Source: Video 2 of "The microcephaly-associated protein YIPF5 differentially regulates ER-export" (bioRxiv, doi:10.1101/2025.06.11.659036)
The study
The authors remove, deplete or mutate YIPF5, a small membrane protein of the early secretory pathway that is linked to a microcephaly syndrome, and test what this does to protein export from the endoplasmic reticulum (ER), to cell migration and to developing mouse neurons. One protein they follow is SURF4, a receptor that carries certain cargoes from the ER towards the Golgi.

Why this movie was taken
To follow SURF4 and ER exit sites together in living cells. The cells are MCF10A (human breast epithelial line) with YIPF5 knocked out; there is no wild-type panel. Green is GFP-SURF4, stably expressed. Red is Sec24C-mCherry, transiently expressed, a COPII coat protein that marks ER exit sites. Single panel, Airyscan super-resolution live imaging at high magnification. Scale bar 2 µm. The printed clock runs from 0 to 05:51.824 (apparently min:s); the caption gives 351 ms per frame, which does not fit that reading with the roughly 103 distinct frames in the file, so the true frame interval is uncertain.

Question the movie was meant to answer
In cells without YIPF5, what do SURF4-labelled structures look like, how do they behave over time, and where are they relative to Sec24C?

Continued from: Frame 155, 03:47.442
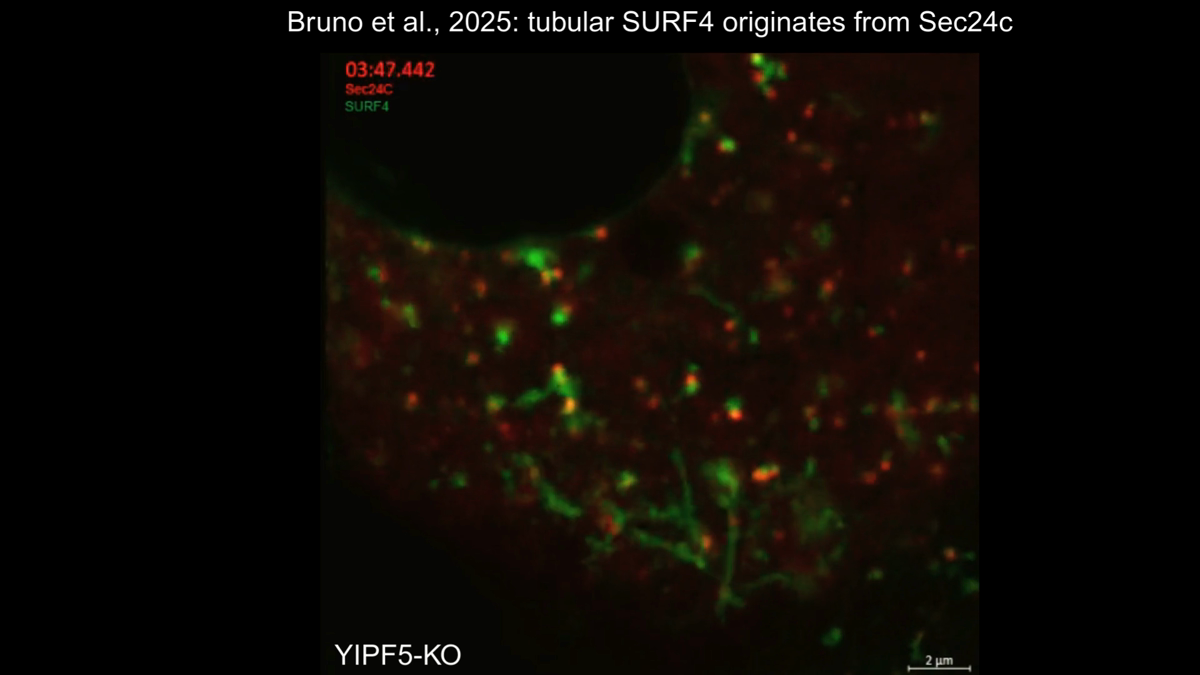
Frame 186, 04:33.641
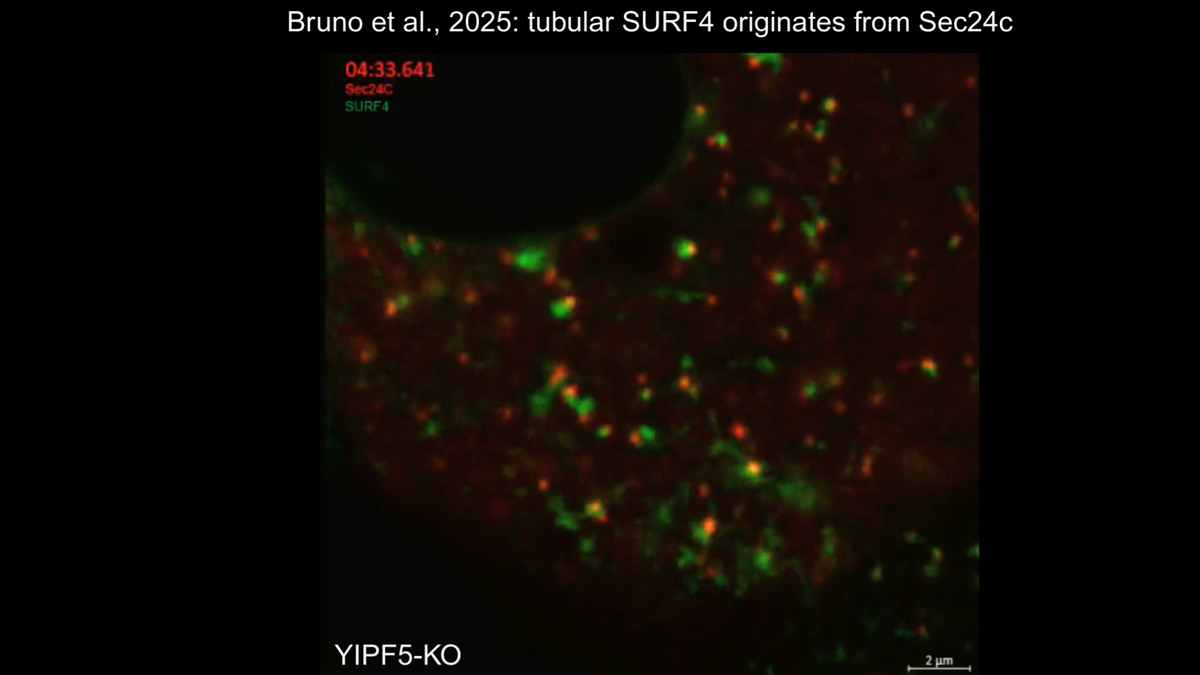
The peripheral web is losing its long tubules, while SURF4 becomes increasingly concentrated beside exit sites. The straight tubules collapse into a tangled mesh by about 235-242 s, then into short pieces and clumps by 274 s, several beside or overlapping Sec24C. This could be loss of pulling tension or breakage, though tubules leaving focus would also thin the web.

Below the nucleus's right side, a Sec24C spot has no such tubule at 242 s and bears a SURF4 rod just over 1 µm long at 245 s. By 249-252 s it is nearly 2 µm long, still ending at that spot. The tubule then shortens, lengthens again and dims to 274 s, moving with its Sec24C spot as one unit. Its appearance at the coat, early lengthening and lasting attachment argue against a tubule merely passing by and fit outgrowth, although capture between two frames cannot be excluded.

A SURF4-Sec24C pair appears between the central body and web by 235 s, with a thin strand leading into the web. The strand soon disappears, but the pair persists, turning as a unit. The central body's left arm shortens without a lasting bridge, and SURF4 collects in two lobes bordered by Sec24C.

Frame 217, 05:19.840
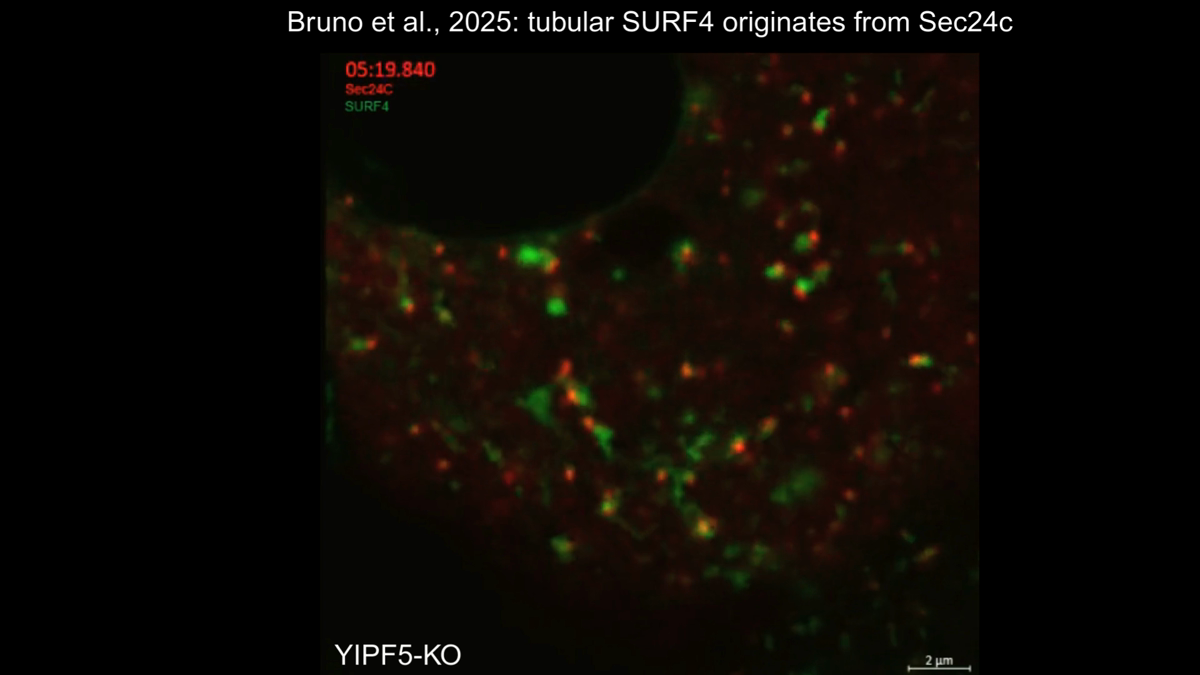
Exit sites near the nucleus are sending SURF4 tubules out from bodies they hold in place. A compact SURF4 body below the nucleus's right side has no tubule at 281 s. By 284 s it bears a thin one about 2.5 µm long, leaving its side away from Sec24C. At 291 s the strand is broken into separate pieces and by 295 s only faint remnants lie beyond the body, while body and coat remain. A passing tubule would less easily explain this, and the gaps favour scission over smooth retraction.

Beside the central body, another SURF4 lobe extends a tail of about 1 µm, again opposite Sec24C, at 288 s. The tail keeps about that length until 306 s and is gone by 309 s. Tubules may therefore be pulled from receptor-rich membrane adjoining the coat, rather than from the coated patch itself.

Association with the coat is not permanent. A SURF4 body under the juxtanuclear compartment keeps a Sec24C cap to about 299 s, but the cap is fading by 306-320 s while the SURF4 stays compact; some signal could have left the focal plane.

The central body's thick left arm lengthens, then spreads into a fan by 320 s. The peripheral web thins further, leaving a branched strand among several Sec24C spots, whose origin is unresolved.

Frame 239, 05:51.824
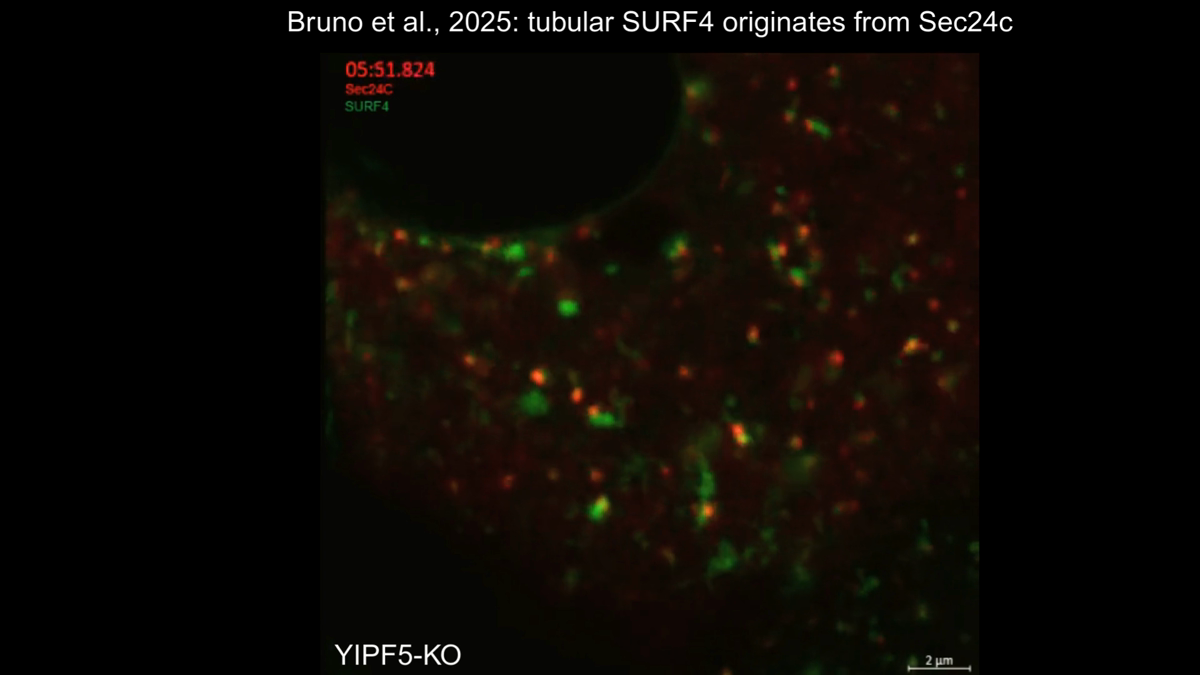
The exit site at the base of the peripheral strand keeps SURF4 membrane attached while the strand repeatedly thins and thickens. At 330-338 s the strand is faint but a thin piece still reaches the compact SURF4 beside Sec24C. At 341 s a brighter branched tubule nearly 3 µm long meets the same site, a gap separates them at 345 s, and by 352 s a strand of about 1.5 µm meets the site again. New outgrowth and release fit, but refilling of one lasting strand, recapture or movement through focus fit too.

Around the central body, the fan condenses into a rounded lobe by 334 s. A neighbouring Sec24C site loses most of its SURF4 between 323 and 327 s but keeps its coat, so exit sites can outlast the receptor membrane beside them. The reverse also holds: the SURF4 body under the juxtanuclear compartment stays compact and bright to the end with only weak, intermittent Sec24C beside it. Another lobe, bordered by Sec24C, pushes out a beaded tail at 341-348 s.

Overall, the movie supports exit sites as a source of some tubules, not all; without wild-type cells it cannot tie this behaviour to YIPF5 loss.

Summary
In this cell, Sec24C-marked exit sites act as lasting attachment points for SURF4 membrane that is constantly reshaped. From other work, COPII gathers cargo receptors at exit sites, SURF4 cycles between ER and ERGIC and can induce tubular ERGIC (PMC9929512), and COPII stays at exit sites while cargo leaves in uncoated carriers (PMC7390636). Here exit-site bodies send out tubules within one or two clock steps of 3.55 s: right of the nucleus by 3.6 s, farther out at 46 and 57-67 s, and below the nucleus at 245 and 284 s. Some break off (57, 291 s), one is drawn back (71-82 s) and some stay joined for over 20 s. The central body branches by 14 s, condenses by 60 s, stretches by 92 s, separates into two lobes by 103 s, rejoins by 142 s and meets a left-hand neighbour at 185 and 224 s. By 352 s its SURF4 is in separate lobes. Near the cell edge, tubules build a web, straighten at 220-227 s, probably by motor pulling along microtubules, then collapse and largely disappear. Loss from focus could mimic some disappearances.

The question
The movie answers this partly. SURF4 form and position are clear: bodies up to about 1.5-3 µm and tubules of about 1-7 µm. About three quarters of Sec24C spots lie within 0.2 µm of SURF4, far more than chance, usually touching a body's side or end. Many peripheral tubules have little Sec24C along them (160, 227 s). The origin stated in the movie's title is well supported for some tubules. The best case is at 0-7 s, where a body draws out into a 4 µm tubule and its site loses over half its SURF4 while keeping Sec24C; 46-57, 57-82, 245 and 284 s add others. The peripheral web's origin stays unresolved, with capture, passing contact or focus changes possible. In the study's companion movie, a wild-type cell shows GFP-SURF4 in an ER network with small puncta, and a knockout cell shows large bodies and long tubules. That is one cell each and lacks Sec24C, so what YIPF5 loss changes at exit sites is still untested, and expressed GFP-SURF4 may itself promote tubules.

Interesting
Several tubules leave SURF4 bodies on the side away from Sec24C (3.6, 67, 284, 288 s). The bodies may have a coated entry side and a tubulating exit side. Confidence is moderate, because at 245 s a tubule ends directly at Sec24C. Faster volumetric imaging with a COPI or ERGIC marker, a labelled SURF4 cargo and microtubules, with and without nocodazole, would test it.

The central body meets the same left-hand neighbour at 185 and 224 s, the tubule tapering from the neighbour the first time and rooted in the central body the second. Exit sites may exchange membrane both ways along a recurrent track. The contacts are fairly clear, but transfer is not shown. Photoactivating SURF4 in one body and looking for it in the other would test this.

Coat and receptor come apart in both directions. Sec24C remains after SURF4 leaves at 43, 142 and 323-327 s, and the first of these sites regains nearly half its SURF4 by about 92 s, so an exit site may empty and refill under a lasting coat. Conversely, a SURF4 body beside the nucleus loses most of its Sec24C by about 320 s and stays compact to the end, as if it had matured away from the coat. Confidence is moderate for emptying and low for maturation, because either signal may leave the focal plane. Volumetric tracking of endogenously tagged proteins, with synchronised cargo release in wild-type, knockout and rescued cells, would test this and whether YIPF5 affects it.

